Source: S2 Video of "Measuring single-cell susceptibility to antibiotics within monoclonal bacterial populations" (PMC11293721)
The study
The authors trap Escherichia coli in about 500 stationary 2 nl water-in-oil droplets on a microfluidic chip, image the chip over time, and measure how individual cells respond to the antibiotic ciprofloxacin.

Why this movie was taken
It follows the whole chip with ciprofloxacin at 7 ng/mL, a dose below the minimum inhibitory concentration; a companion movie shows a chip without antibiotic. The bacteria are E. coli W3110 making red fluorescent protein, shown here as white on black, so only the bacteria are visible. Droplets sit in square wells 120 µm wide, in 13 rows of 38 or 39, and stay in place throughout. Cells are loaded at random, so some droplets may hold none at the start. The picture is stitched from many smaller fields. The clock at top left reads 08:00 h in the first usable frame and 24:00 h in the last; frames are probably 30 min apart (the interval given for the growth measurements). Scale bar 500 µm.

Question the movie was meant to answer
What happens over time to the bacteria in each droplet at this dose, in amount and appearance, and how alike are the droplets?

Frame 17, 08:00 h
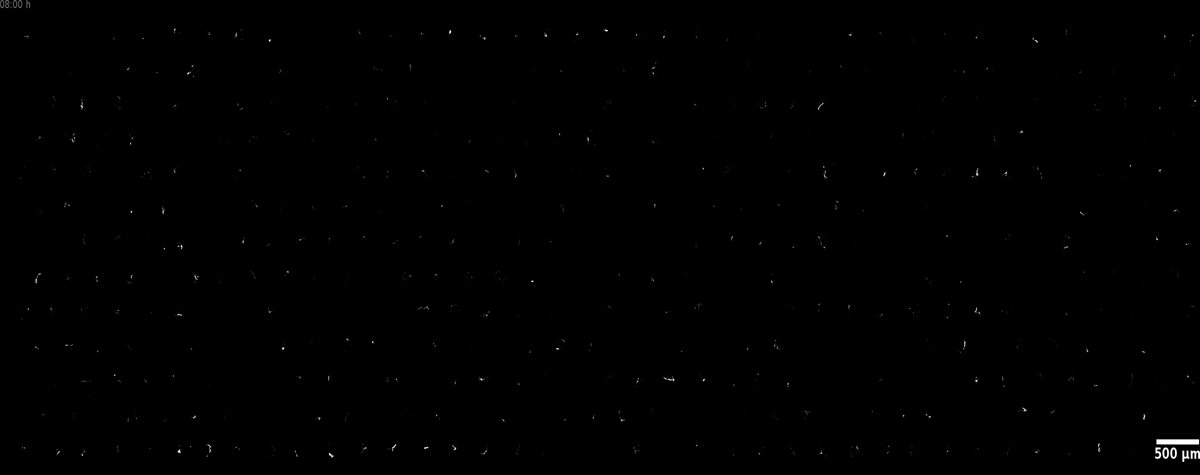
Each droplet is a separate 2 nl culture, so the descendants of the few *E. coli* loaded into it grow, divide or die without mixing with their neighbours. The fluorescent protein builds up in living, growing cells, so its signal roughly tracks bacterial mass, though brightness per cell can also change. Ciprofloxacin traps DNA gyrase and topoisomerase IV on cut DNA, producing double-strand breaks. In *E. coli* generally, RecA then activates the SOS response: LexA is cleaved, repair genes switch on, and SulA blocks FtsZ ring assembly, so damaged cells keep elongating without dividing. Below the MIC, repair can often keep pace, and the experiment asks how differently genetically similar cells fare.

At 08:00 h the bacteria are still sparse and already differ between droplets. They are clearly detectable in about half of the roughly 500 positions: many of these hold only a compact spot or a few faint specks, while others hold curved streaks, some about as long as a well is wide. The streaks are most likely filaments that have kept elongating without dividing. The study's close-up of nine droplets at this dose shows, at the same clock time, long curved and crossing filaments, with separate short cells beside them in several droplets; at chip scale those short cells are faint specks at best. That SulA causes the elongation is inferred. The dark positions are either empty from random loading or hold cells too dim to see. One frame cannot show which cells are growing, nor does the clock establish how long they have been exposed.

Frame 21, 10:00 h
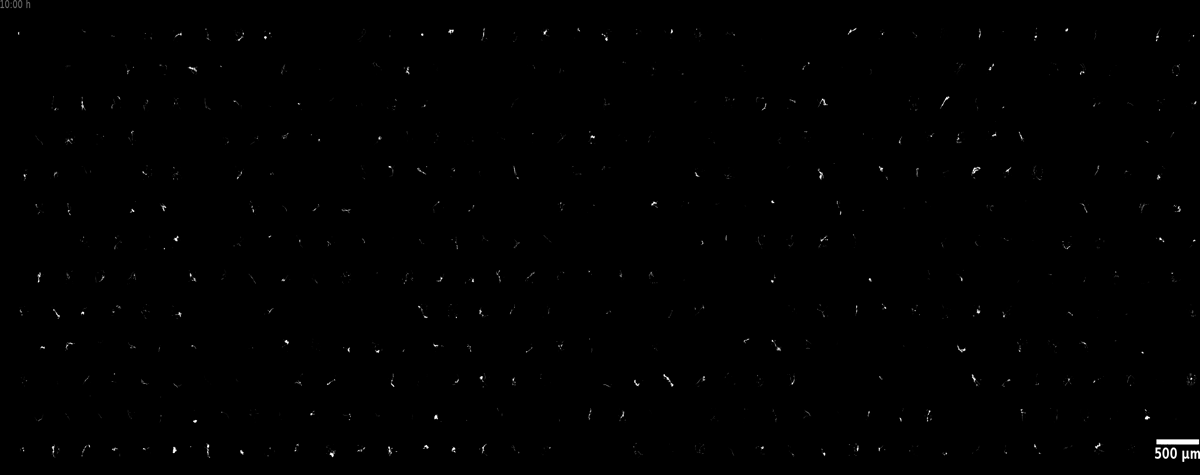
The bacteria in most droplets are gaining mass steadily: the chip's fluorescent protein signal rises about 2.4-fold in these two hours, a doubling roughly every 1.6 h, and the typical droplet about doubles. Damage therefore slows biosynthesis only modestly. On the study's antibiotic-free chip, starting from a similar signal, the bacteria gain nearly four-fold in two hours, doubling about once an hour; the comparison is rough because the two displays may be scaled differently. The lineages are uneven: some droplets now hold bright, thickened streaks or tangles, while others keep a small spot or faint scattered specks. Bacteria are now detectable in about 80 more droplets than at 08:00 h, so many of the dark positions were occupied by dim cells.

The streaks bend, straighten and change pose almost completely between time points, as flexible filaments would if swimming cells or fluid moved them. They are probably elongating while SulA blocks division. Because movement and focus also make brightness flicker, the upward trend is more reliable than any single step, and rising protein per cell may contribute.

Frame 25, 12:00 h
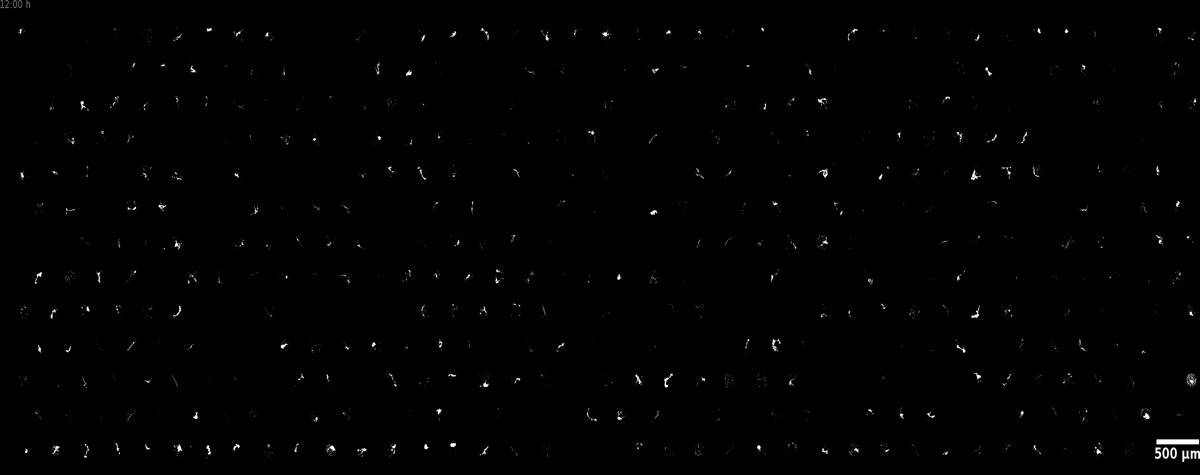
Droplets are now separating by how their bacteria grow, not only by how much. In most occupied droplets the fluorescent protein signal keeps climbing, about 1.8-fold across the chip in two hours, and most of it stays in one or a few streaks or tangles that fold and reorient between time points. That fits cells still making protein and envelope while SOS holds back division; the branched shapes are probably crossing filaments. Division is not absent from these lineages, however. The close-up droplets at this dose show many short cells scattered around the filaments by now, and on the whole chip they are largely hidden by the brighter tangles.

One droplet at the end of a row goes further: its scattered specks increase steadily until they fill most of the droplet as a grainy disc. This suggests many separate cells spreading through the liquid, probably a lineage whose repair kept pace and whose division continued or resumed. A larger starting number or a different local dose could also explain it, and a resistant mutant cannot be excluded. Other droplets still hold only a small spot or faint specks, with little net gain, so these cells may be arrested or dead.

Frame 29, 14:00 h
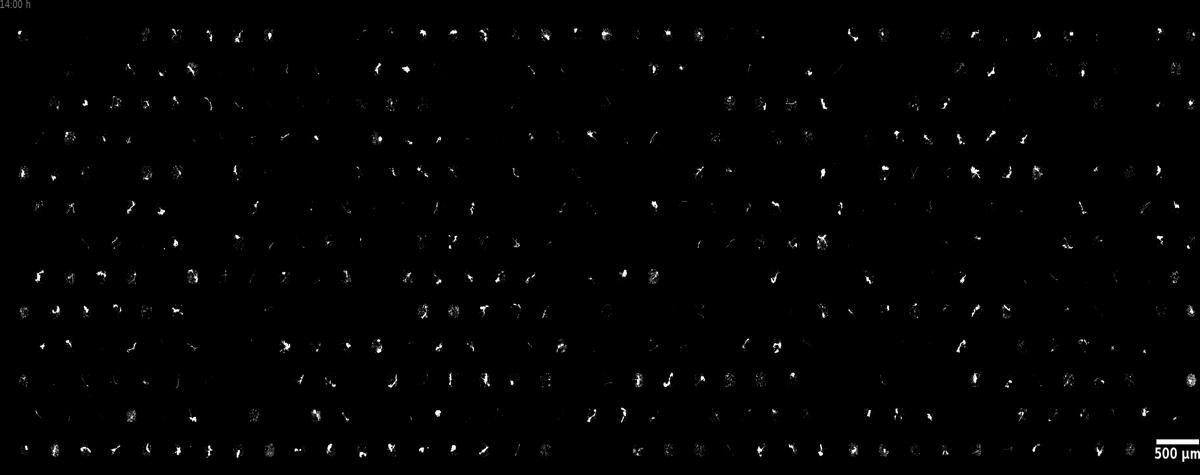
Short, dispersed cells are becoming visible in many droplets, so the grainy disc at the row end was an early case rather than an exception. Bacteria fill most of the droplet in only a couple of cases at 12:00 h but in about twenty by 14:00 h, while the chip's signal rises another 1.8-fold. In the clearest cases faint specks multiply until they fill the droplet. This fits short cells proliferating and dispersing, probably because repair keeps pace and SulA is low enough for FtsZ rings to form.

Most of the filled droplets are mixed: a bright streak or tangle persists while grains accumulate around it, and the close-up droplets confirm filaments and short cells together. Filaments may be releasing short daughters; *E. coli* K-12 filaments under sub-MIC ciprofloxacin bud short cells repeatedly from their tips, and these divide normally (PMC9839882). Alternatively, short cells may be growing beside siblings that remain filamentous; single divisions are not resolved here. So many separate droplets changing makes a rare resistance mutation in each unlikely, and makes a purely local dose difference less likely.

Neighbouring droplets still hold only a folding streak, and some faint ones barely gain or fade from view, so recovery is far from synchronous.

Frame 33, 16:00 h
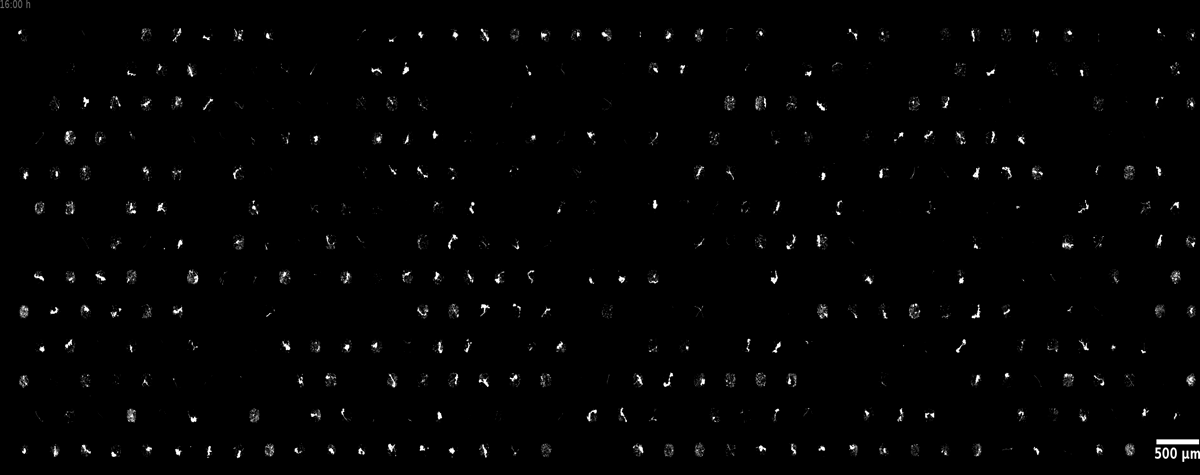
Short cells fill more and more droplets, about fifty by 16:00 h against twenty at 14:00 h, though droplets dominated by filaments or compact bodies remain commoner. In some droplets a streak dominates at first and grains then fill the space around or instead of it; others begin with faint grains and end as an even disc. Filaments really do give way to short cells in at least one close-up droplet at this dose: it held long filaments around midday, short pieces two hours later, and only dispersed short cells by 16:00 h. In most others the filaments stay among the short cells. Probably, as breaks are repaired, LexA builds up again, SulA is degraded by Lon protease, and FtsZ rings can form along a body already carrying several chromosomes, either throughout it or at its tips.

Fragmentation alone would add cells without mass, and overall gain is slowing: the chip's signal rises only about 1.35-fold in these two hours. The change is not shared by all. Nearby droplets keep thick, folding tangles with few or no grains, and several faint, thin streaks show little net gain. The latter may be slow-growing, arrested or dead.

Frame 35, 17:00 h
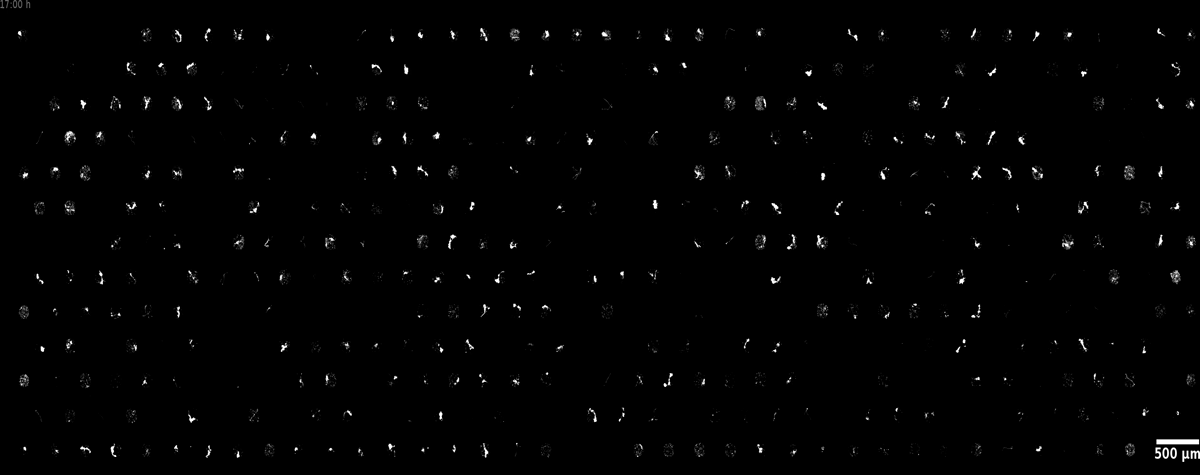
Droplets continue to switch from filamentous growth to division one at a time, and no chip-wide recovery has begun. In one droplet near the middle rows, a bright streak at 16:00 h is surrounded by grains half an hour later and has become a grainy disc by 17:00 h, again fitting filaments dividing into dispersing short cells. Two rows below, another droplet fills with more grains, while its immediate neighbour keeps the same thick, bent body throughout. Such different fates side by side suggest that each lineage's own damage and repair history, probably more than its position, sets when SOS eases.

The bacteria in the lower rows have probably not lost mass, although both grains and streaks dim there between 16:30 and 17:00 h. Sealed droplets would be unlikely to lyse together, and the upper rows hold steady, so a focus or illumination change is likelier; whether the signal returns will test this.

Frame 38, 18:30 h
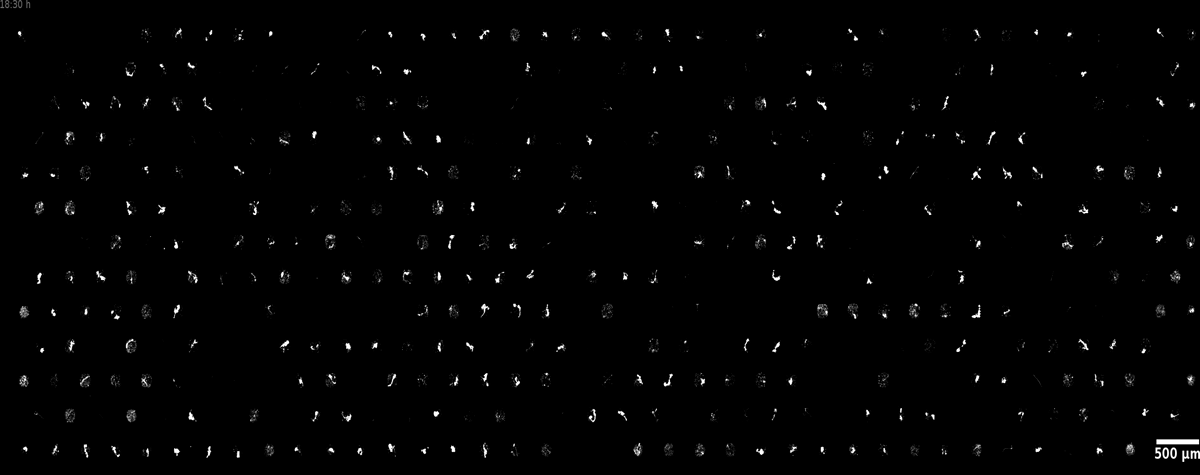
Short cells keep accumulating droplet by droplet, and filaments often remain among them. Near the left side, low on the chip, scattered grains that were present but faint at 17:00 h thicken into an evenly grainy disc by 18:30 h. Two rows above, a droplet that held a thick streak becomes surrounded by grains from 17:30 h, and a bright curved body is still there at 18:30 h. In the row between, a grainy droplet shows a clear curved filament again from 18:00 h. So a disc that looks even at one time can still contain a filament that has drifted out of focus, and loss of a streak in one frame does not prove it divided. This fits filaments releasing short daughters as SOS eases, or short siblings growing beside them. Close neighbours still hold thick, folding bodies with few grains.

One faint, thin streak keeps the same place and orientation throughout without gaining signal. Unlike the folding filaments, it is probably an arrested or dead cell stuck in place.

The lower rows' signal has returned to roughly four-fifths of its earlier level, too fast for growth alone, so the earlier dimming was optical rather than lysis. The upper-row droplets lost about half their signal together at 17:30 h and have recovered only partly, so their weaker discs are not good evidence of death.

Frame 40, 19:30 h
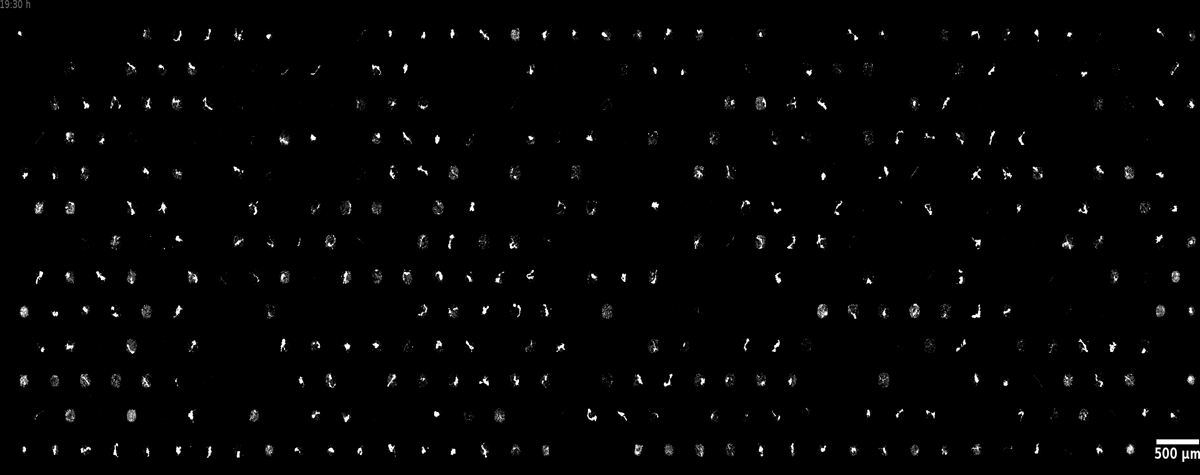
Dividing cells keep increasing in some droplets while filaments survive among them, so recovery need not convert a whole lineage at once. In the lower left, two neighbouring droplets that were faint at 18:30 h gain about two-fold and five-fold in this hour and become fairly even discs of short cells. Two others beside them still hold a bright streak within the disc; their brightening is no more than that of the whole row. Much of the chip-wide rise this hour is the optical dimming wearing off: the typical droplet is only about 5% brighter than at 16:30 h, so mass gain has become slow in most lineages. Three rows above the four, a droplet with short streaks gains a haze of grains but keeps its bright body. These filaments may be budding off short daughters while the rest of the body stays long, or they may be siblings whose SOS is still active.

Many droplets still hold only thick bodies without visible grains, and these bodies now change pose less between time points than they did in the afternoon. Two small spots in one low droplet stay fixed without gaining signal, and are probably arrested or dead cells. A thin streak in the row above the bottom bends yet hardly brightens, so movement alone does not show growth.

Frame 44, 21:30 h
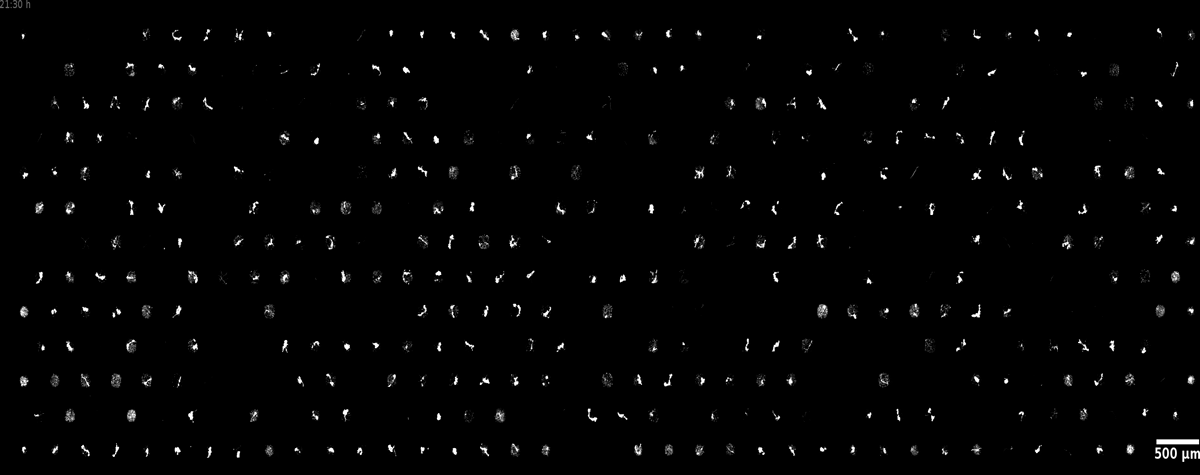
The bacteria have stopped gaining mass overall: the chip's signal is level or slightly lower over these two hours, and the typical droplet loses about 5%. Their movement is dying down too. Tangles that took a new pose every half hour in the afternoon now mostly keep the same one. Swimming cells probably drove that motion, and *E. coli* lose motility when oxygen runs out in crowded droplets (PMC12541401); sticking to the droplet boundary would look the same. Late growth still occurs: in one left-hand droplet grains fill in around a short streak by 20:30 h, and a few faint droplets toward the upper right become weak grainy discs.

Elsewhere short cells become less evenly spread. The dim haze of grains weakens by about a tenth while the brightest bodies hold or gain. One mostly even disc develops thick bright bodies from 20:30 h, and in the same row a droplet of loose loops ends as one thick, bent body. The close-up droplets favour clumping: around 21:00 h a dense patch of short cells forms in a disc that had no filament left. Renewed SOS cannot be excluded. At the chip's margin the discs have also shrunk and brightened since the afternoon, probably because these droplets lose water, which would concentrate cells and drug.

One thin, faint streak fades steadily until barely detectable. That cell has possibly lysed, though slow drift out of focus is not excluded; a similar streak nearby persists unchanged.

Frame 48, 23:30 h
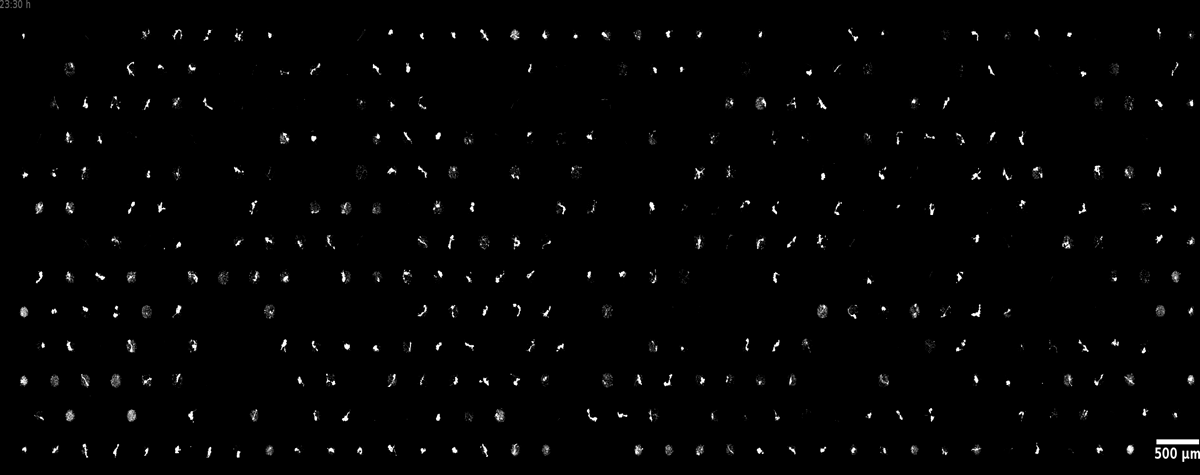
The bacteria have stopped gaining mass in nearly all droplets, and most keep their form across these two hours, whether they hold a tangle or dispersed short cells. The chip's signal falls about 7%, more in the dim grains than in the bright bodies, which scarcely move any more. Growth has probably stopped as nutrients, oxygen or both run low in the sealed droplets, although continuing drug damage could also limit it; the slight fall may be cells settling out of focus, dimming, or lysing.

A minority still change, in both directions. Toward the left, a droplet that held only faint, crossing thin streaks fills with grains and is a grainy disc by 23:30 h, and a nearly dark droplet becomes a weak grainy disc, both fitting late division. Low on the left a filament keeps brightening and still swings from pose to pose. Elsewhere, two neighbouring rows each have a droplet in which a tangle with surrounding grains resolves into one bent or looped body with few grains. There, short cells have probably clumped onto the filament, as in a close-up droplet where the free cells around a dense mass become sparse; lysis or loss of focus is also possible. Without a rise in signal, this is poor evidence for renewed SOS filamentation.

One faint, thin streak remains in place, so that cell is probably arrested or dead but intact.

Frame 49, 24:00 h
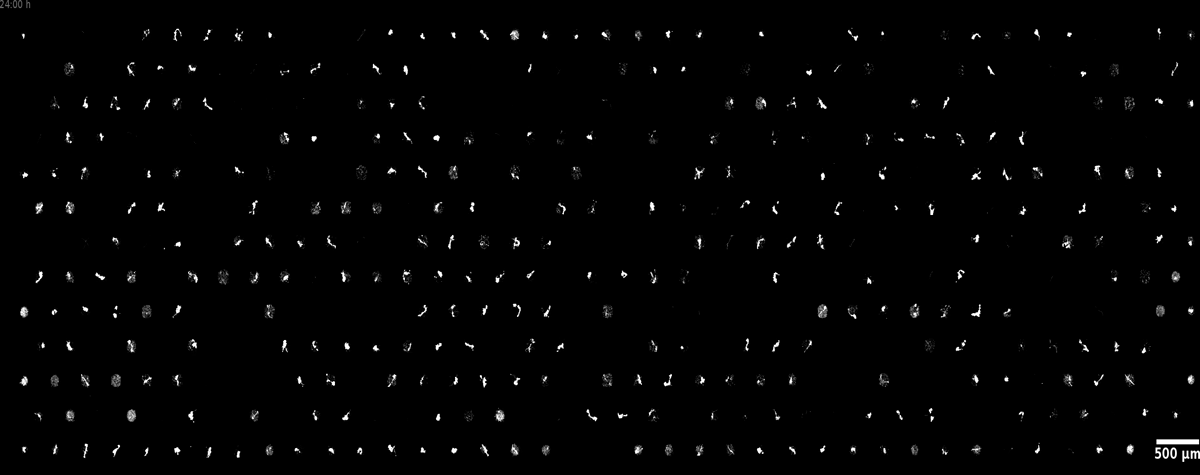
The bacteria end the movie at a plateau: in this last half hour almost every droplet keeps its amount of signal, and most bodies keep the same pose. The few changes look like rearrangement more than growth. In one dense disc of short cells a bright streak becomes visible, while two rows from it grains and a vague streak resolve into one thin, straight filament. Nearby, a streak among grains breaks up into a looser scatter. Changes in both directions, this fast and without clear mass gain, probably reflect filaments and short cells drifting through focus in mixed populations, so some one-step "switches" seen earlier may be the same effect; those that persisted remain better evidence of division.

Two faint, thin streaks stay in place, probably arrested or dead cells, and one barely visible pair of specks almost disappears, possibly by lysis or loss of focus.

At this dose, then, most lineages gained mass, but the droplets end unlike one another: compact tangles, dispersed short cells, mixtures, and some that barely grew. About one in ten of the droplets that held detectable bacteria by early afternoon has lost most of its signal, mostly faint filaments, so some lineages probably died.

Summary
Each droplet isolates the descendants of a few *E. coli*, so its red fluorescent protein signal roughly reports that lineage's mass. Ciprofloxacin traps gyrase and topoisomerase IV on cut DNA. In *E. coli* generally, the resulting SOS response makes SulA, which blocks division while growth continues; repair lowers SulA and lets division resume. The movie shows form and signal, not SOS itself.

At 08:00 h the bacteria were sparse specks and streaks; the study's close-up movie at this dose shows the streaks are filaments, with short cells beside some. The chip's signal doubled about every 1.6 h to 10:00 h and every 2.4 h to 14:00 h, then slowed sharply and peaked near 19:30–20:00 h, ending about 8% lower. Dispersed short cells filled about 20 droplets by 14:00 h, 50 by 16:00 h and 60 by 19:30 h, usually with filaments still among them. The abrupt dimming at 17:00–18:30 h was optical. From the afternoon on, tangles moved less and were nearly still after 20:00 h, while grains thinned around compact bodies. Discs at the chip's margin shrank, probably through water loss. Nutrient or oxygen limitation probably ended growth.

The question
At 7 ng/mL most occupied droplets gain mass: those detectable at 08:00–09:00 h gain about eight-fold by 20:00 h, but the spread is wide. They end as compact tangles, dispersed short cells, mixtures, or faint cells that barely grew. About a tenth of those detectable by early afternoon lose most of their signal, probably by death. The frames at 08:00, 14:00, 19:30 and 24:00 h show this best.

The antibiotic-free chip supports a drug effect: from a similar signal its bacteria double about once an hour, and by 12:30 h some 64% of its bright droplets are filled with cells, against about 20% here at the peak. None of its 353 detectable droplets faded, though that movie stops at 12:30 h. Display scaling may differ. Compact bright clumps also form there, so not every bright body here is a filament. Single divisions, cell numbers and death are not resolved, starting numbers vary, and dark droplets may be empty.

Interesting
1. Filaments and short cells share droplets, in the close-up movie as well as here. Filaments may bud off daughters while staying long, as K-12 does under sub-MIC ciprofloxacin (PMC9839882), or siblings may differ in SOS activity. I am sure of the coexistence, unsure of the cause. Time-lapse every few minutes with a *sulA* promoter reporter would distinguish these.

2. Neighbouring droplets fill with short cells hours apart, and a few lineages fade away. Timing and fate may reflect each lineage's own damage and repair, or its starting number and growth rate. The asynchrony is well supported, though one-step switches may be focus effects. Counts of founders, a dead-cell dye and *sulA* or *recA* mutants would test this; regrowing recovered cells in drug would check for resistance.

3. Late in the movie bodies stop moving and grains give way to compact bodies. Clumping is the best-supported reading, because the close-up shows a dense patch of short cells forming in a disc and clumps also form without drug; renewed SOS, lysis or focus remain possible. Loss of motility through oxygen depletion, as known in other *E. coli* droplets (PMC12541401), could stop the motion, as could sticking. Non-flagellated or adhesin-deficient strains and an oxygen sensor would test this.

